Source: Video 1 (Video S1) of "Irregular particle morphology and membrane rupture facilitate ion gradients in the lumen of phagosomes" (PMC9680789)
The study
The authors made silica particles of defined shape, cubes and six-armed hexapods, to ask how the shape of a particle affects its handling by human immune cells and the properties of the phagosome (the membrane compartment that encloses an ingested particle). A hexapod has a core of about 1 µm with six rods about 2.5 µm long, and is over 6 µm across. The cells are dendritic cells grown from blood monocytes of healthy donors (moDCs).

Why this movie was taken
It is the live-cell view of moDCs given hexapods, accompanying measurements on fixed time points after particle addition. Cyan is DAPI, a DNA dye; green is the hexapods, labelled with streptavidin-Alexa Fluor 647, a pH-insensitive dye. The grey background looks like transmitted light (not stated). Single panel, 104 frames. The printed clock runs from 00:00 to 05:09, read as hours:minutes because the caption gives 5 h, so about 3 min per frame. Scale bar 10 µm.

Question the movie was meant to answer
How do the cells and the hexapods behave towards each other over several hours, and when does any interaction happen?

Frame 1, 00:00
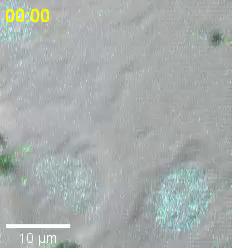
Monocyte-derived dendritic cells sample their surroundings by macropinocytosis and phagocytosis. In phagocytosis generally, receptors bind a particle, actin pushes membrane around it, and the sealed phagosome then matures by fusing with endosomes and lysosomes. A hexapod strains that process: at over 6 µm across it is more than half as wide as the nuclei here, and its rods offer narrow tips and deep gaps that the membrane must either follow or bridge. The movie asks whether and when these cells engage such a particle. Because the Alexa Fluor 647 label is pH-insensitive, it will report where a hexapod is, not whether its compartment has sealed or acidified.

At the start, the cells appear spread and thin, their margins barely visible as faint ridges in what is probably transmitted light. DAPI marks two oval nuclei, each roughly 10 µm long and intact in outline, and part of a third at the field's edge. The hexapods lie toward the periphery: dark bodies, probably cores, some with labelled spots nearby that fit projecting rods. One lies within a few micrometres of the dimmer nucleus, so it may already touch that cell, but without a clear cell border I cannot tell contact from mere proximity. No hexapod lies against the brighter nucleus, and nothing yet demonstrates uptake.

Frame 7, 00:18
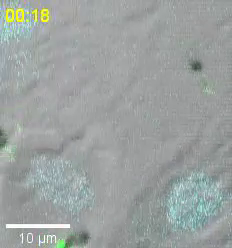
The cells now appear to be moving hexapods about, though nothing yet shows them enclosed. The isolated hexapod travels about 5 µm in 18 minutes, mostly in one direction and away from the field's edge, and turns on the way: its labelled spot, probably a rod tip, swings from beside the core to below it. The nuclei shift less and in other directions, so stage drift does not explain this. A particle this size diffusing freely should wander several micrometres in each 3-minute interval, so its short, persistent steps suggest attachment to a cell. Probably rearward actin flow or a moving thin margin carries it, although medium flow is not excluded.

The hexapod beside the dimmer nucleus instead moves in and out of view, its rods reorienting while nearby ridges reshape every few minutes. That fits restless membrane handling the particle, perhaps by its rods. Another hexapod edges into view below. Surface-bound and internalised particles would look alike here.

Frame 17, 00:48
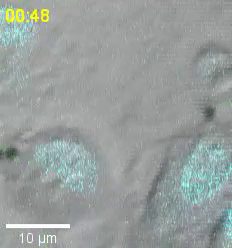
A hexapod and the cell with the brighter nucleus are converging, probably because that cell is pulling the particle in and then following with its body. The isolated hexapod keeps its earlier heading and covers about 7 µm by 00:33, then nearly stalls. From about 00:39 the nucleus advances the opposite way by almost 4 µm and narrows, as the cell's edge sharpens into a ridge pointing toward the particle. The advance begins just as a neighbour's intensely DAPI-positive nucleus crowds against this one from behind, overlapping it at 00:39–00:42. Displacement by the neighbour is therefore an alternative to active pursuit of the particle. The core-to-nucleus gap shrinks from about 16 to 5 µm, and opposed motions rule out stage drift. Inward transport on a thin margin still fits the particle's own motion best. A rod could now touch the thicker cell body, but engulfment is not shown.

The cell with the dimmer nucleus gains a clearer, rounded margin, suggesting it has thickened; its hexapod leaves view and returns within 4 µm of the nucleus. A weakly DAPI-positive round body, about 7 µm wide, arrives beside the first hexapod, perhaps a small or dying cell. The lower hexapod has left view.

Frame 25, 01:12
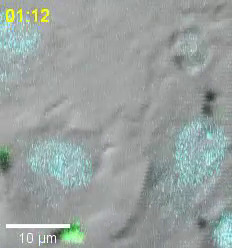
The cell with the brighter nucleus now gathers particles at its front, mainly by moving its body to them. The first hexapod hardly moves while the nucleus advances over 3 µm, and from about 00:57 the thick cell margin meets it; its core ends within 2 µm of the nucleus. A second dark, spiky core enters by 00:54, and the gap between the two cores closes from about 7 to 2 µm. The first core has a faint label spot beside it; the newcomer shows no detectable label of its own, so its outline suggests a hexapod but the fluorescence does not confirm one. If both are hexapods, their rods must interleave or overlap in depth. A shared membrane sheet drawing both inward would explain the approach, though entangled rods could too. By 01:09 a faint ridge runs beside both, perhaps the cell's thin margin spreading past them.

Near this cell's rear, another dark core, also without detectable label, travels almost 4 µm in the nucleus's direction, as if carried along, attached or inside. Beside the dimmer nucleus, two cores come within about 1 µm by 00:51, but the one left in view then retreats, so close approach there is reversible. A brightly labelled hexapod stays nearly still below that cell. Enclosure remains undemonstrated.

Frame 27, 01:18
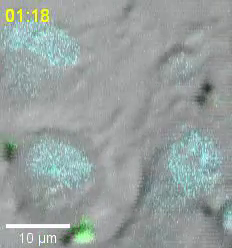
The cell with the brighter nucleus now loses the close approach it had made to the hexapod pair. Its nucleus backs away by almost 2 µm while the pair moves about as far the opposite way, so the gap opens from about 1.5 to 5 µm. The cores stay roughly 2 µm apart as they shift and turn together, which supports a physical link, either a shared membrane or interlocked rods. Closeness to the nucleus was therefore not evidence of capture. The pair could still sit on this cell's thin margin, or another cell may be pulling it. The weakly DAPI-positive body approaches the pair as its round outline gives way to a ridge, so it may be a spreading cell.

The core near the rear keeps its heading although the nucleus reverses. This weakens my earlier idea that this cell carried it along; a neighbouring cell, whose nucleus lies beside the core, may hold it instead. A hexapod edges about 1 µm nearer the dimmer nucleus. Another nucleus advances about 6 µm into view, without a visible hexapod. Uptake remains unshown.

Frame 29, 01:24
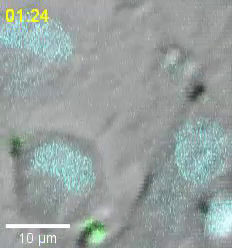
The cell with the brighter nucleus resumes its approach to the hexapod pair, so the earlier separation was not release. Its nucleus advances about 2 µm, and its side margin straightens into a faint line reaching almost to the pair, as if tension runs between cell and particles. The two cores draw together from about 2 µm to a nearly merged body, either pulled together or tilted so that one overlies the other.

The neighbour near this cell's rear advances almost 3 µm until its nucleus abuts the core there, which moves only about 1 µm. This favours the neighbour as that core's handler, but its intense DAPI signal could also mean a leaky, dying cell.

The initially dimmer nucleus has overtaken the other: since the start its mean DAPI signal has risen almost threefold, against about one fifth. Its area shrank, yet its summed signal still doubled, so this cell has probably taken up dye faster; from here "dimmer" and "brighter" name only how the two cells began. This nucleus becomes indented, a common shape in monocyte-derived cells. Its hexapod sits at a corner of the cell margin and shifts with the nucleus by about 1 µm, suggesting attachment. The brightly labelled hexapod, previously still, turns and moves 2 µm the same way. The upper nucleus retreats oppositely, excluding drift. Enclosure remains unshown.

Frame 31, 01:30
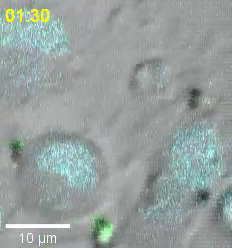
The cell with the brighter nucleus now brings its rear core close as the neighbour lets its contact go, so my reading at 01:24 that the neighbour handles that core looks wrong. The core moves steadily about 1.5 µm to the brighter nucleus's edge while the neighbour's nucleus withdraws about 2.5 µm. The nucleus tapers toward the core, and the weak DAPI haze behind it draws into a narrower zone, probably because this cell is contracting its rear. The core could lie in, on or under that cytoplasm.

The hexapod pair and the nucleus both shift about 1 µm rearward, as coupling would predict, and two cores are again distinguishable, so tilt rather than fusion explains the merged look. The weakly DAPI-positive body moves off about 4 µm and rounds up, making it an unlikely handler.

The cell with the dimmer nucleus rounds from an angular outline, leaving its nearly stationary hexapod at its rim, more consistent with peripheral attachment than with enclosure.

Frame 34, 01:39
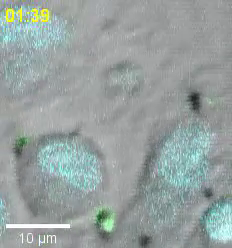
The cell with the brighter nucleus is stretching out, but it has not secured its rear core. Its side margin lengthens into a straight edge reaching toward the brightly labelled hexapod, and its nucleus, no longer tapered, swings about 2 µm that way. The core stays behind and separates by roughly 1 µm. My 01:30 assignment of that core to this cell was therefore too strong; the neighbour's intensely DAPI-positive nucleus also returns without moving it. The hexapod pair stays within about 2 µm of the nucleus's front, so that association lasts better.

The cell with the dimmer nucleus becomes angular again as its nuclear indentation flattens, probably from renewed traction. Its hexapod moves inward almost 1 µm but remains at a corner of the margin, perhaps an adhesion point. The brightly labelled hexapod moves about 1.5 µm toward this cell, mostly by 01:33, possibly pulled by its edge. Enclosure remains unshown.

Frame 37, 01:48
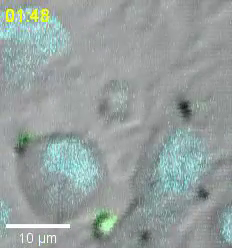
The cell with the brighter nucleus keeps its front hexapod pair, probably through a membrane or cytoskeletal link. Its nucleus retreats about 1 µm and the pair follows by about 2 µm in the same general direction, keeping the gap near 2 µm. Because the brightly labelled hexapod barely shifts, stage drift does not explain this.

The rear core moves almost 1 µm the same way while the neighbour's intensely DAPI-positive nucleus withdraws about 2.5 µm. That strengthens the brighter-nucleus cell's claim to the core, which now lies beside a clearer ridge that may be this cell's margin. A further dark core, without detectable label, now sits in the weak DAPI haze at this cell's rear. The side margin still points at the brightly labelled hexapod and nearly touches it, but the particle only turns slightly.

The cell that began with the dimmer nucleus rounds again as its nucleus becomes more deeply indented, with its hexapod still on the rim. The weakly DAPI-positive body reverses course, covering several micrometres between frames, and briefly looks angular; it may be a motile cell or a loosely attached one. No hexapod is demonstrably enclosed.

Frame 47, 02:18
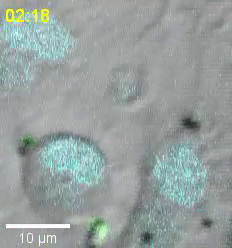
The cell with the brighter nucleus still keeps the front hexapod pair close: both move rearward by about 2 µm between 01:57 and 02:18, most of the nuclear retreat coming by 02:09 and the gap changing by only about 1 µm. This supports a mechanical link or a shared moving margin. At 02:12 the pair lurches about 1.5 µm toward the nucleus, but half of that is reversed by 02:15, so a lasting elastic recoil after delayed tension is not shown. The nucleus becomes rounder as it retreats.

The rear core moves almost 5 µm in the same direction but outruns the nucleus and separates, so the claim I strengthened at 01:48 was premature. The neighbour's intensely DAPI-positive nucleus overlaps the core at 02:09, then leaves without it. The unlabelled core in the brighter-nucleus cell's weak DAPI haze makes an excursion of several micrometres and returns toward the field's edge; it could lie inside, above or below the cell, and nothing identifies it as a hexapod.

The cell that began with the dimmer nucleus keeps its indentation and its rim-bound hexapod. The brightly labelled hexapod mainly turns. The weakly DAPI-positive body visits the brighter-nucleus cell, then moves over 7 µm away in six minutes, without a hexapod.

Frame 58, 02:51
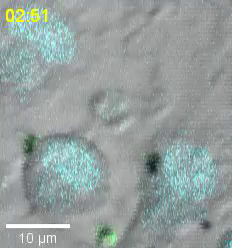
The cell with the brighter nucleus now draws its front hexapods inward, the strongest sign of handling so far and possibly of uptake. The particles, seen as one merged dark body, leave the front margin, cross the nuclear edge from about 02:30 to 02:39, and reach the nucleus's flank by 02:45, where they pause. They travel about 9 µm while the nucleus shifts less than 2 µm, mostly the opposite way, and the rear core barely moves, so neither stage drift nor cell-body movement explains this.

A phagosome moving inward by dynein along microtubules would fit the direction, as would rearward actin flow carrying surface-bound particles. The average of about 0.35 µm/min does not choose between them: it is slower than phagosomes 3 µm wide in macrophages (about 2.3 µm/min, PMC5719076) and than actin flow along cell protrusions (1–5 µm/min, PMC2518865). A large, many-armed particle dragging on the cell might slow either. Overlap with the nucleus in projection cannot separate these.

The unlabelled core in this cell's DAPI haze is gone by 02:21 after heading for the field's edge, so it has probably left view. The cell that began with the dimmer nucleus loses much of its nuclear indentation but keeps its hexapod at the rim, so the two associations are diverging.

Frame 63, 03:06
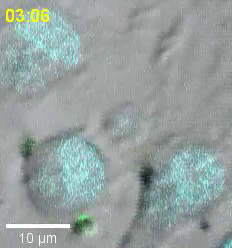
The cell with the brighter nucleus is now carrying its front hexapods along its side margin, so I overstated the inward movement at 02:51 as a sign of uptake. The merged dark body travels about 2.5 µm along the flank while the nucleus withdraws about 1.5 µm, widening the gap between them to roughly 3 µm; the nearly still rear core excludes stage drift. Ending at the cell's edge fits surface-bound particles carried by cortical flow, though a peripheral phagosome remains possible. From 02:57 a faint line spans the space toward the neighbouring cell, perhaps a thin protrusion or a rod.

The cell with the dimmer nucleus gains a second likely contact. The brightly labelled hexapod tumbles until 03:00, then jumps about 3 µm by 03:03 and settles near its lower margin, as if a rod were caught and pulled. The nucleus swings away from the rim-bound hexapod, which stays put, supporting peripheral attachment. Enclosure remains unshown.

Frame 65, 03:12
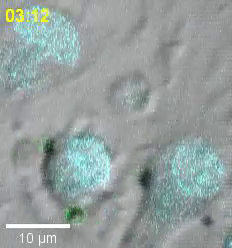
The cell with the dimmer nucleus contracts abruptly and brings both of its hexapods with it, the clearest evidence yet that it grips them. Until 03:09 little moves; by 03:12 the margin holding the rim hexapod has pulled in about 3 µm, and that particle has travelled the same distance while staying on the edge. The brightly labelled hexapod moves about 2 µm toward the shrinking cell, which strengthens the 03:03 reading that it was caught. The merged body beside the brighter nucleus barely shifts, excluding stage drift.

Probably actomyosin contraction rounds and thickens the cell, since its rim darkens and its nucleus becomes compact. Faint ridges and a rounded, weakly labelled outline, about 4 µm wide, appear outside the old margin; they could be retraction remnants, a bleb or thin membrane around a rod. Both hexapods still sit at the periphery, so this shows attachment, not enclosure. The weakly DAPI-positive body withdraws about 4.5 µm without a visible hexapod.

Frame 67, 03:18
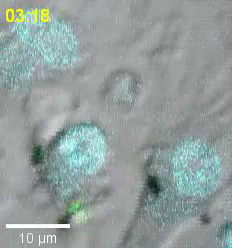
The cell that began with the dimmer nucleus is relaxing its contraction and spreading again. By 03:15 an arched ridge appears several micrometres beyond its upper margin, probably a new thin lamella driven by actin assembly, and the nucleus shifts about 2 µm toward it. The rim hexapod moves about 2 µm outward, roughly at right angles to the nucleus, and sits beside this reshaping fold, so the particle probably follows the margin rather than the cell body. The nucleus becomes rounder, and its weak DAPI haze trails down to the brightly labelled hexapod, whose label stays in place as a dark body separates beside it. That could be its core tilting into view, or another particle.

The cell with the brighter nucleus draws its merged body inward by about 1.5 µm, all after 03:15, while its nucleus and the rear core barely move. A margin ridge now runs outside the body, which lies within the DAPI haze. This revives the possibility of uptake, weakened at 03:06, but a particle on top of the cell would look similar.

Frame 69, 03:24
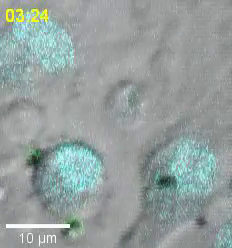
The cell with the brighter nucleus keeps drawing its merged hexapod body inward, which strengthens the renewed case for uptake. The body travels about 2 µm, mostly by 03:21, from beside the side margin to the nuclear edge, while the rear core shifts less than 1 µm the other way, excluding stage drift. DAPI haze now surrounds it and the margin lies 3–4 µm outside. Dynein-driven transport of a phagosome would fit, but so would cortical flow over the cell's surface.

The cell with the dimmer nucleus rounds up again, so the spreading at 03:18 was brief. Its nucleus moves almost 3 µm toward the brightly labelled hexapod, whose label shifts a similar distance the same way and rejoins the dark body, favouring a tilting core over a second particle. The rim hexapod hardly moves and ends outside the smooth margin, like an anchored surface contact. A faint rounded outline nearby, without clear DAPI signal, may be a retracting lamella or bleb.

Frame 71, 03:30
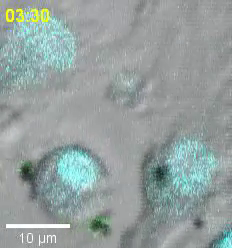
The cell that began with the dimmer nucleus stays rounded while both hexapods slide around its periphery, as expected for surface-held particles on a mobile cortex. The rim hexapod moves about 2.5 µm down the margin and slightly outward. The brightly labelled one travels about 4 µm the same way round, while the nucleus barely shifts, so cortical flow or a turning cell is likelier than drift. That lower hexapod's label and dark body again separate at 03:27 and realign by 03:30, fitting a tumbling particle.

This nucleus shrinks in projection from about 7.5 to 6 µm and its DAPI signal becomes more intense. Its summed signal does not rise, so the same dye is being packed into a smaller area rather than more entering. Rounding of the nucleus with the cell or early chromatin condensation would both do this. The nearby rounded outline disappears.

In the cell with the brighter nucleus, the merged body stops moving inward and slips about 1.5 µm along the nucleus and back toward the margin. It stays within the DAPI haze, so uptake is possible but unproven.

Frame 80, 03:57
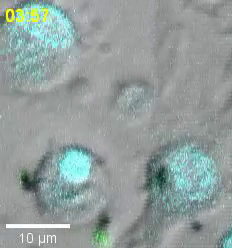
The cell that began with the dimmer nucleus is probably dying. Its nucleus shrinks from about 6 to 5 µm by 03:39, then stays small, round and intensely DAPI-positive. Chromatin condensation now fits better than simple rounding, because the cell was already round while the nucleus kept shrinking, and the summed DAPI signal stays roughly level, though saturation could hide some gain. The cell stops respreading. From about 03:48 a dark, fold-like zone forms below the nucleus, perhaps a vacuole, a surface fold or an overlying particle. Both hexapods tilt, cores separating from labelled parts, and almost stop travelling from about 03:48. They stay peripheral, so complete engulfment has not preceded this change.

The upper cell also rounds, mainly between 03:48 and 03:54, as its DAPI signal brightens and small bodies, perhaps retraction remnants, appear outside it. No hexapod is visible on it, although part of it lay outside the field until it rounded, so dye or light stress is as plausible as particle damage.

The neighbouring cell with the merged body rounds too but keeps a large, mottled nucleus. Its body shifts about 1 µm toward the margin by 03:42, then partly returns; its uptake remains possible but unproven.

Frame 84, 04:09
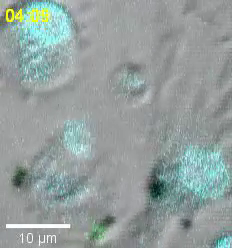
The dying cell now appears to rupture, which strengthens the 03:57 reading of death. It stays round until 04:06, its nucleus small and intensely DAPI-positive, then within one 3-minute step loses its sharp margin and leaves a flattened, faint remnant. The nucleus jumps about 4 µm to the upper edge, elongates and dims, so its chromatin has probably loosened or leaked, or the nucleus has left focus. Neighbours stay in focus, excluding field-wide defocus. Membrane lysis after chromatin condensation fits secondary necrosis, though other lytic deaths would look similar. Both hexapods remain outside the remnant, shifting only about 1 µm, so neither had been fully engulfed. Whether they contributed to death is unknown.

The neighbour carrying the merged body instead respreads from about 04:03. Its nucleus becomes angular and moves about 2 µm away, while the body shifts almost 2 µm along the margin. The body thus sits peripherally again, weakening but not excluding uptake. The upper cell stays rounded and intact.

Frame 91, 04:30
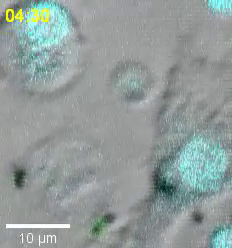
The ruptured cell is now losing its remaining DNA signal, confirming that it is dead. Its DAPI-positive nucleus fades in place from 04:09 to 04:18 and is gone by 04:24. The gradual loss fits chromatin dispersing or being digested after lysis better than an abrupt focus change. A pale, slightly swollen ghost remains, perhaps cytoskeleton and membrane still stuck to the substrate. Both hexapods stay beside it, with a net movement under 1 µm. They had already nearly stopped by 03:48, after the nucleus condensed but some 20 minutes before rupture. Their earlier travel may therefore have depended on forces the dying cell had already lost, though stillness alone does not prove it.

The living neighbour rounds its angular nucleus after a brief indentation. Its merged body sits at the margin until 04:18, then moves about 1 µm inward as cytoplasm or membrane appears outside it. Uptake is again plausible, but similar excursions have reversed. The rear core moves almost 2 µm toward this cell's far side, handler unclear.

The upper cell's outline widens slowly, by less than 1 µm, through swelling or respreading, while its nucleus stays intensely labelled.

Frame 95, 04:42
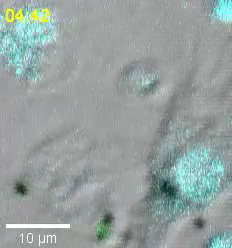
The upper cell now lyses too, and its earlier widening therefore looks like swelling, not respreading. It expands slightly further by 04:33, then by 04:36 loses its sharp round margin, leaving only a faint trace. Its nucleus shifts about 2.5 µm sideways and turns ragged and mottled, with DAPI signal spread beneath it. Membrane failure after osmotic swelling fits. This death differs from the first: the nucleus had not shrunk to a small bright disc beforehand, and the summed DAPI signal does not drop when the margin fails. No hexapod is visible on this cell, so dye or light stress remains as plausible a cause as particle damage.

The living neighbour brings its merged body against its nucleus: the body moves inward less than 1 µm by 04:33, then the nucleus shifts about 1.5 µm. DAPI haze surrounds the body, with the margin nearly 3 µm outside, keeping uptake plausible but unproven.

Beside the first ghost, the rim hexapod drifts almost 2 µm and the brightly labelled one turns. Particles can thus move beside a dead cell; remnant collapse, medium motion or a neighbour's margin could do this, so motion alone does not reveal a living handler.

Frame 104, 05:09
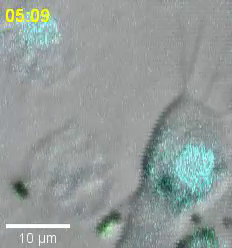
The living neighbour is contracting and thickening, and it keeps its merged hexapod body as it does so. Mostly after 05:00, its margin becomes a sharp, curved edge and its far end narrows to a cone with a thin strand trailing behind, probably a retraction fibre pulled out by actomyosin tension. Its nucleus narrows from about 7.5 to 6 µm, which could reflect rounding or the start of the compaction seen before the first cell died. The body slips about 1 µm toward the margin by 04:48 and is back by 05:09, ending within the DAPI haze some 3 µm inside the edge. Uptake is therefore plausible, but enclosure is never demonstrated in this movie.

The same cell's lower margin advances to the brightly labelled hexapod, which pivots by 04:48, so a living cell may now be handling the particle left by the dead one. The upper lysed cell loses much of its DAPI signal, as the first ghost did. At the lower edge, hexapod label and dark material come to border another nucleus, suggesting a further association.

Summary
Dendritic cells capture particles with surface receptors and use actin to move and enclose them; a hexapod more than 6 µm across strains this process. From 00:18 hexapods travelled persistently, and by 01:12 one cell had two cores at its front, a faintly labelled hexapod and a spiky companion without label of its own. This pair later moved with the nucleus (01:48–02:18), suggesting a mechanical link. The pair, by then seen as one body, moved about 9 µm rearward to the nuclear flank by 02:45, slid to the cell margin by 03:06 and returned to the nucleus by 03:24. At 05:09 it lay within the DAPI haze, about 3 µm inside the edge.

A second cell kept a hexapod on its rim, acquired another at about 03:03 and pulled both inward when it contracted at 03:12. Its nucleus condensed by 03:39, the cell apparently lysed by 04:09 and its DAPI signal was gone by 04:24, with both particles still outside. An upper cell, without a visible hexapod, lysed by 04:36. DAPI signal rose for hours in the nuclei of both followed cells, fastest early on in the one that died.

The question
The movie answers this partly. Cells and hexapods probably interact within the first 20–70 minutes: directed travel appears by 00:18, gathering at a cell front by 01:12 and shared movement by 01:48. The clearest grip is at 03:12, when margin and particles retract together. Contact is then prolonged, mobile and often reversible. Uptake is plausible only for the merged body (03:24–03:30, 04:30–05:09), but a particle on top of the cell would look similar. Without a membrane marker, depth or a pH signal, neither enclosure nor its time can be established. At least two hexapods remained peripheral until their cell died. Some dark cores, including the rear one, showed no reliable label and may not be hexapods.

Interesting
1. Hexapods stay at the cell edge for hours. The rim particle was there by 01:24 and still outside at lysis, perhaps because rods stall cup closure. I am confident it was not fully engulfed, but unsure why. Imaging membrane and F-actin in 3D, with an outside-only particle stain and cubes as a control, would test this.

2. Two cells lysed, one after nuclear condensation and one after apparent swelling. Death is near certain; its cause is unknown. The first nucleus roughly tripled its mean DAPI signal well before it condensed, and then shrank without gaining total signal, so dye loading preceded condensation. That keeps dye and light toxicity open. Internalised amorphous silica can kill macrophage lines (PMC3032735), but neither dead cell showed uptake. Particle-free, dye-free and low-light controls, with caspase, membrane-integrity and lysosomal-damage reporters, would help.

3. The merged body moved inward at about 0.35 µm/min, then reversed. This could be cortical flow carrying surface particles or transport of a phagosome. In macrophages, 3 µm phagosomes move persistently to the nucleus at about 2.3 µm/min (PMC5719076), so slow, reversing motion slightly favours surface flow, although a hexapod may behave differently from a bead. A membrane marker and pH-sensitive label, with acute myosin or dynein inhibition, could separate these.

